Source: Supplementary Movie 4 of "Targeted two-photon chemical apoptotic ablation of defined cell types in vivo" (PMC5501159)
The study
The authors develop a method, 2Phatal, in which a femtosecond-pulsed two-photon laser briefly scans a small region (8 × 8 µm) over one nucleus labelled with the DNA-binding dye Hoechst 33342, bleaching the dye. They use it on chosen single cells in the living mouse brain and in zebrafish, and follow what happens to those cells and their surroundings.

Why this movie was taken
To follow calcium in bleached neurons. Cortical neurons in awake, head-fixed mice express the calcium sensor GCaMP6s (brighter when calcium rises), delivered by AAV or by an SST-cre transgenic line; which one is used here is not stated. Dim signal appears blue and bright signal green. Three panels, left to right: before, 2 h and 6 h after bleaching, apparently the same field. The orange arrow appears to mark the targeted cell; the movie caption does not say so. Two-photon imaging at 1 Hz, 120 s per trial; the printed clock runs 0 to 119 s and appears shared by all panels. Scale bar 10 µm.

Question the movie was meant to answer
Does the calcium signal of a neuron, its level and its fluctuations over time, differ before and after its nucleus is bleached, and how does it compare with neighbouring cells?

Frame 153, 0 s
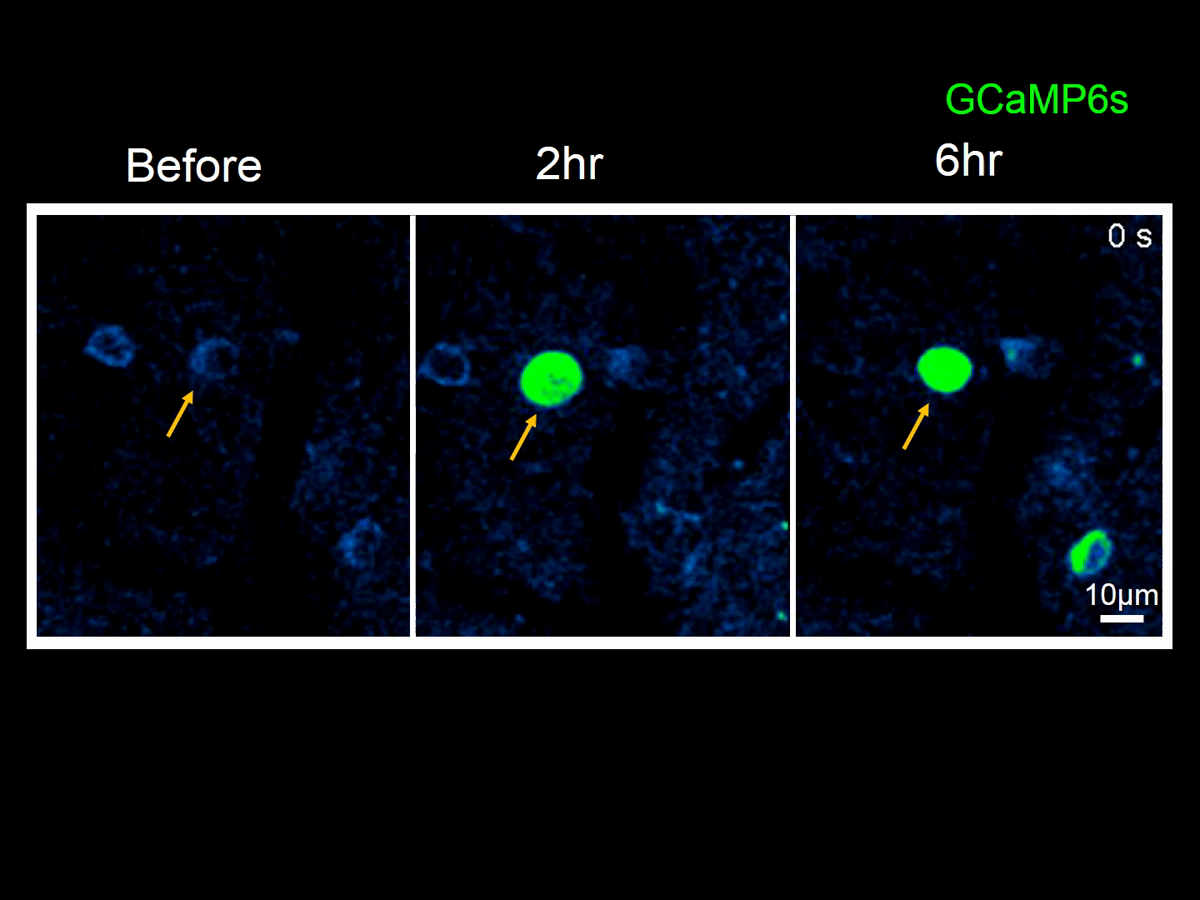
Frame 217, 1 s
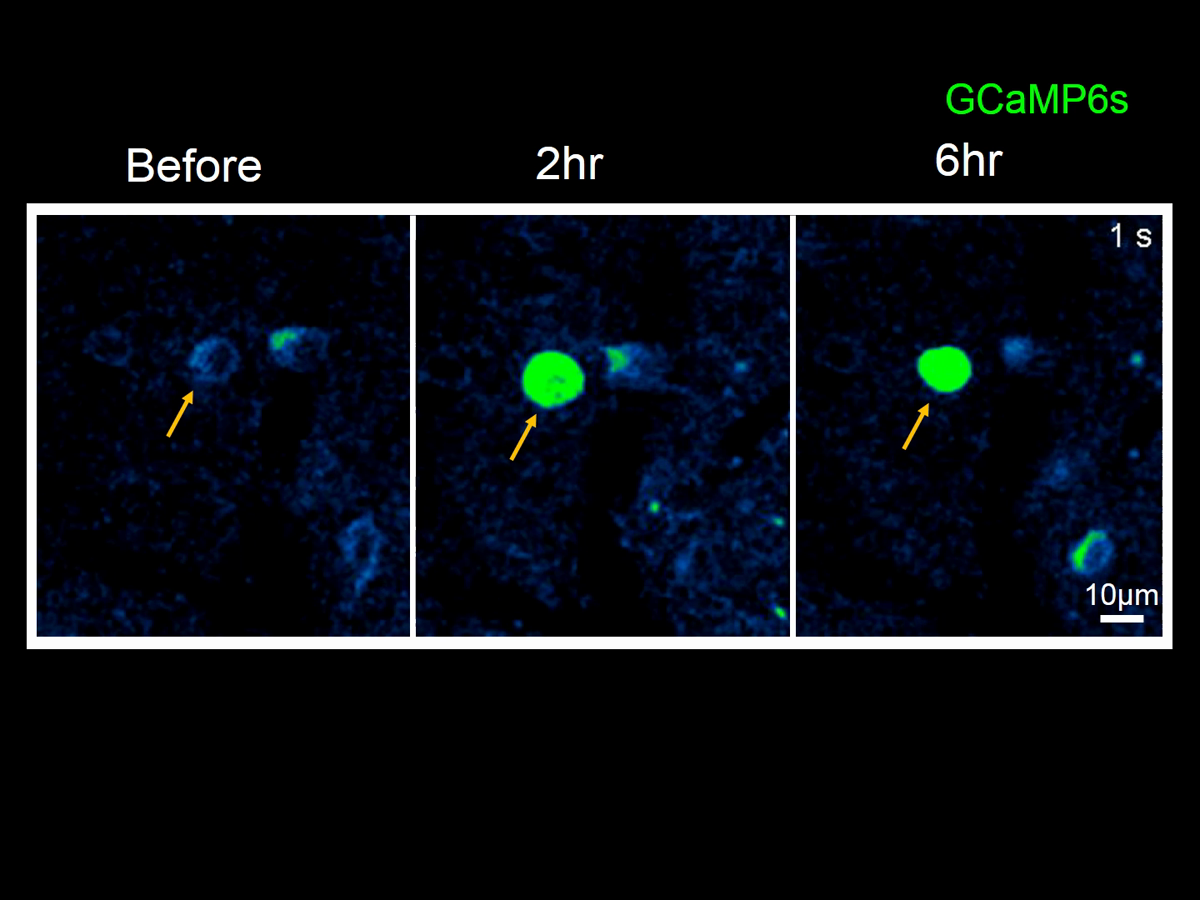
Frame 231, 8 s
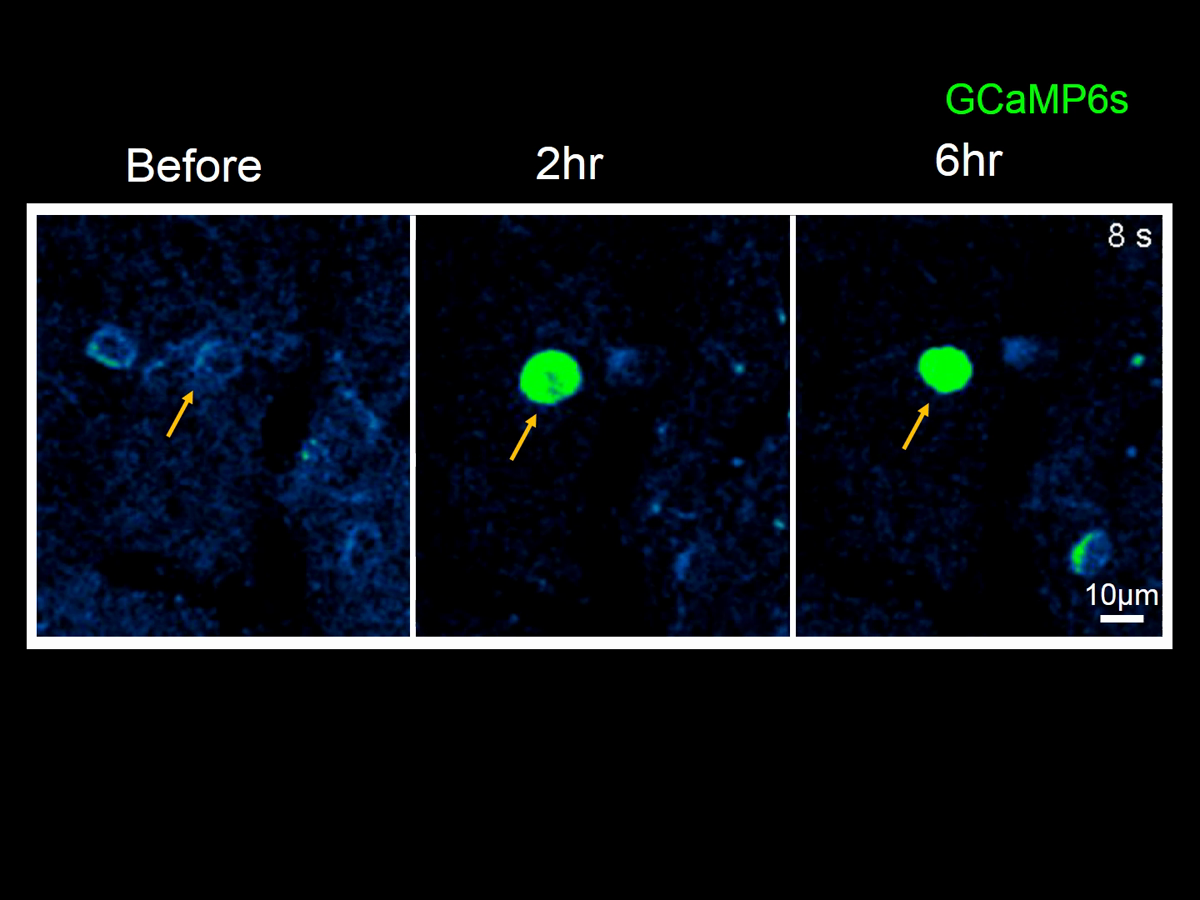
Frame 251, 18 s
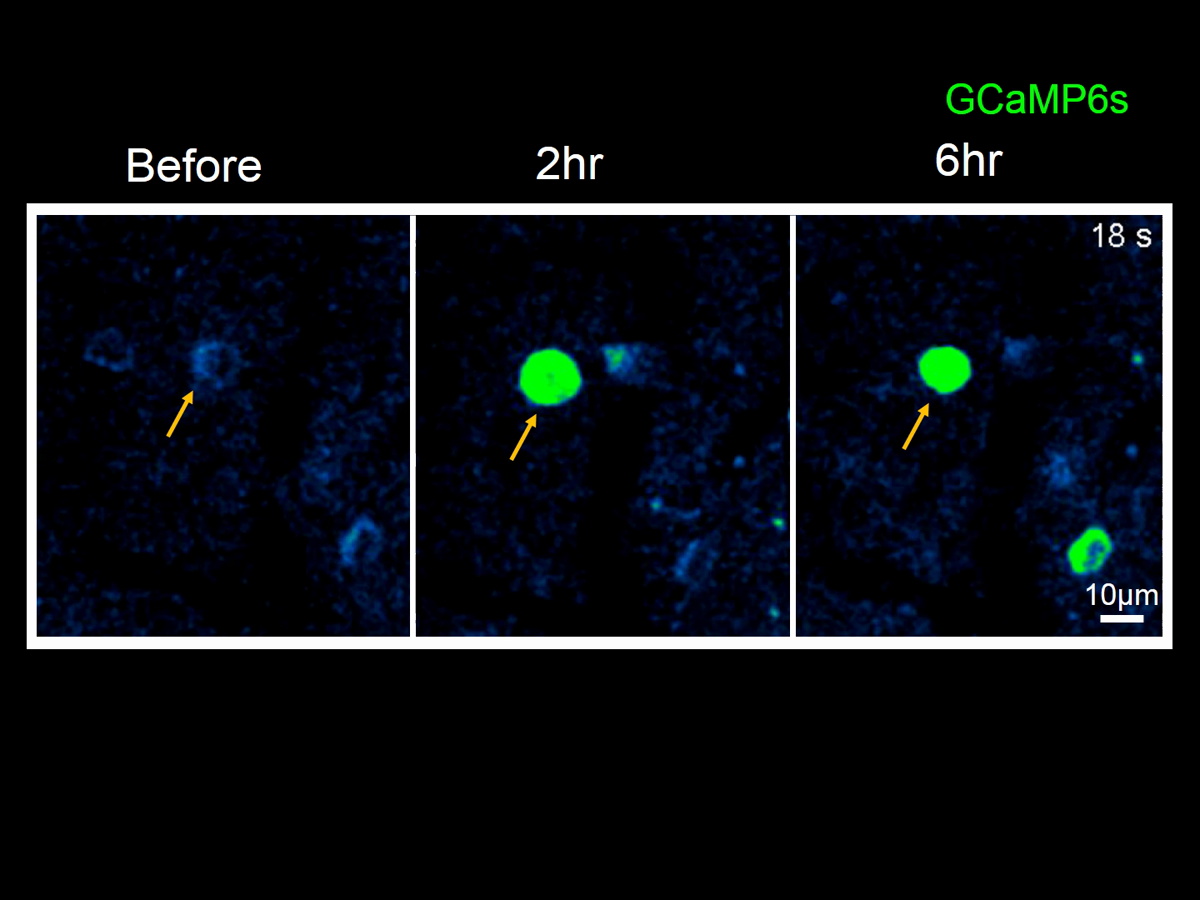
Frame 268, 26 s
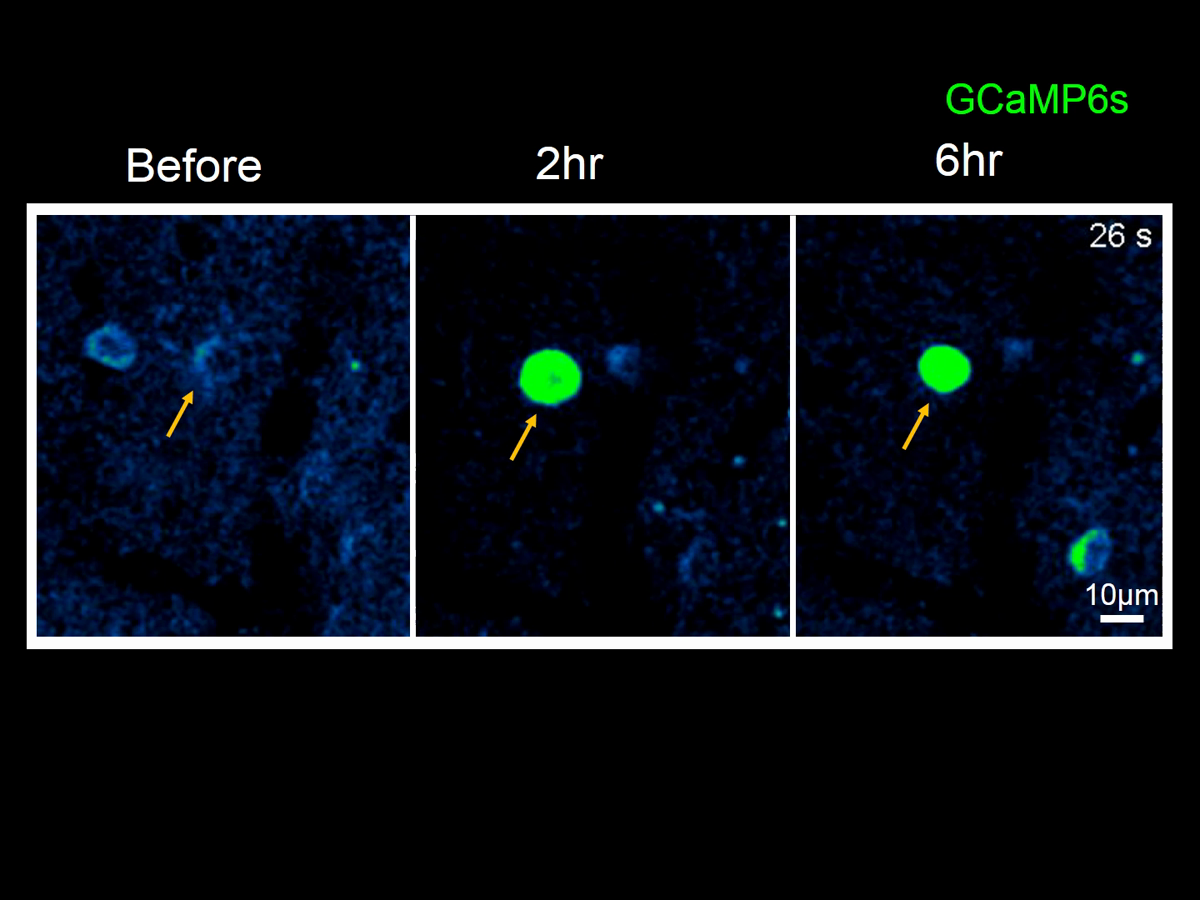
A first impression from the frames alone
The bleached neuron stays in a compact, sensor-retaining, high-signal state at both 2 h and 6 h. Seen: the soma is at the display ceiling in every sampled second at 2 h and 6 h, yet remains one smooth, rounded body with no visible blebs or fragments. Before bleaching, the same cell cycled between a dim ring and brief peaks (46, 63, 71, 82 s). Known: cytosolic GCaMP drains from a neuron whose plasma membrane has ruptured, and severe calcium overload often leads to breakup. Inference: by 6 h the membrane probably still holds protein, so this may be a long-lived stage of failed calcium control before lysis. The two recordings do not show that the signal stayed high in between.

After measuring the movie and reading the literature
Dying neuron glows steadily while shrinking, as published
One brain cell marked for death with a laser stays brightly lit by its calcium sensor in recordings at 2 and 6 hours, but its lit body is smaller at 6 hours, and the source paper already shows and names this as calcium overload during programmed cell death.

What cannot be tested comes first. This cell has no membrane dye, no red calcium-independent channel and no unclipped data, so whether its membrane is intact, and what its calcium level is, are not shown.

What is seen, in 1 of 1 targeted cell: before bleaching, a dim ring with brief peaks (CV 0.51); at 2 h and 6 h, one smooth bright disc that hardly fluctuates (CV 0.02 and 0.04), while all 3 neighbours still do. No fragments appear in the plane; solidity is 0.98 at both times.

Two details need correcting. At 6 h the interior is wholly clipped, but at 2 h only about 82% is; an off-centre dimmer patch is present in 92% of images and gone by 6 h. It may be nucleus not yet filled, which is inference. And the lit body is not the same: 13.2 micrometres at 2 h, 11.0 at 6 h, with no overlap, although panel scale agrees within 3%. By one measure 0 of 3 neighbours shrink; by another, 2 of 3 do and one grows, so a focus change is not fully excluded. Because of clipping, equal brightness at the two times cannot be claimed.

The paper already covers this. Its representative trace is flat and raised at 2 h (about 1.7 dF/F) and lower at 6 h (about 1.0); events and s.d. fall in 11 bleached against 14 normal cells, though the level is not plotted for the group. Figure 5c follows one neuron at 1, 2, 4 and 6 h, bright and becoming smaller. Supplementary Figure 4d shows one cell bright at each hour from 2 to 6 h and gone at 1 day, beside an unchanged control. The gap the first reader flagged is thus filled in print, for other cells.

The authors' account fits: calcium overload, nuclear entry of sensor (Movie 5), Annexin V binding and later clearance. A purely optical cause is unlikely, since the rise comes hours late, includes dendrites, and mRuby2 does not visibly follow in 3 of 3 cells to 3 h. Evidence the other way: in Figure 6a shrinkage is not obvious, and the calcium-independent cytoplasmic label looks brighter centrally at 2 h and dimmer at 6 h, so redistribution or some loss of protein may contribute.

That retained sensor implies a membrane still holding protein is reasonable and agrees with retained YFP at 6 h, but is untested. 'Before lysis' is not supported: the reported end is apoptotic bodies and engulfment. Filled, silent neurons are also known in injured slices (PMC11232372). The finding is real in outline and already in the source paper.

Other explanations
1. Long-lived stable stage of failed calcium control awaiting lysis (first reader): about 8%. For: bright at both times; protein retained. Against: smaller at 6 h; the one plotted trace falls from about 1.7 to 1.0 dF/F; paper reports apoptotic bodies and engulfment, not lysis. Lysis itself was never tested.
2. Autofluorescence, photoproduct or sensor redistribution/concentration as sole cause: about 5%. Against: onset hours after bleaching, dendrites light up too, mRuby2 does not visibly follow GCaMP in 3 of 3 cells of Fig. 5a to 3 h (merged image, by eye). For a contribution: Fig. 6a red signal changes at 2 h; no red control is shown with GCaMP at 6 h.
3. Display gain as sole cause: about 2%. Background is lower after bleaching (median green+blue 31 before, 6 and 9 after), so gain or offset may differ, but neighbours keep ring shapes and fluctuate.
4. Focus change as cause of the smaller 6 h outline: about 25% for that sub-claim. For: neighbour sizing inconsistent between measures and in-trial drift. Against: non-overlapping ranges, and the same change in Fig. 5c.

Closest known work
Nearest: PMC5501159 (opened), the same experiment; shows 2-6 h persistence. Left as new: only the membrane-integrity argument, untested.
PMC11232372 (opened, passages): injured neurons in neonatal slices become 'GCaMP-filled', silent, calpain-dependent, compared with propidium iodide; cites calpain-dependent nuclear entry. Same filled, silent look plus a membrane dye; differs in slice trauma and population counts, not one cell followed in vivo.
PMC12034461 (opened, passages): GCaMP6s/mRuby imaging after hypoxia-ischaemia; death read from mRuby loss. Shares the principle; no comparable plateau in the passages read.
PMC9313431 (not opened, abstract opening only): glutamate-induced delayed calcium deregulation in culture; a lead only.

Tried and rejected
First script ran out of memory, rerun. Swelling at 2 h: not claimable, clipped edges bloom and the before diameter depends on threshold (11.0-12.5 um). Fluctuation after bleaching: none above CV 0.02-0.04, but clipping would hide it. Held and repeated frames removed before the per-cell statistics. Panel zoom as cause of smaller size: rejected, distances within 3%. Global focus shift: not settled; two neighbour measures disagree. mRuby2 could be judged only by eye on the merged figure. Searches found no nearer in vivo precedent than the source paper.

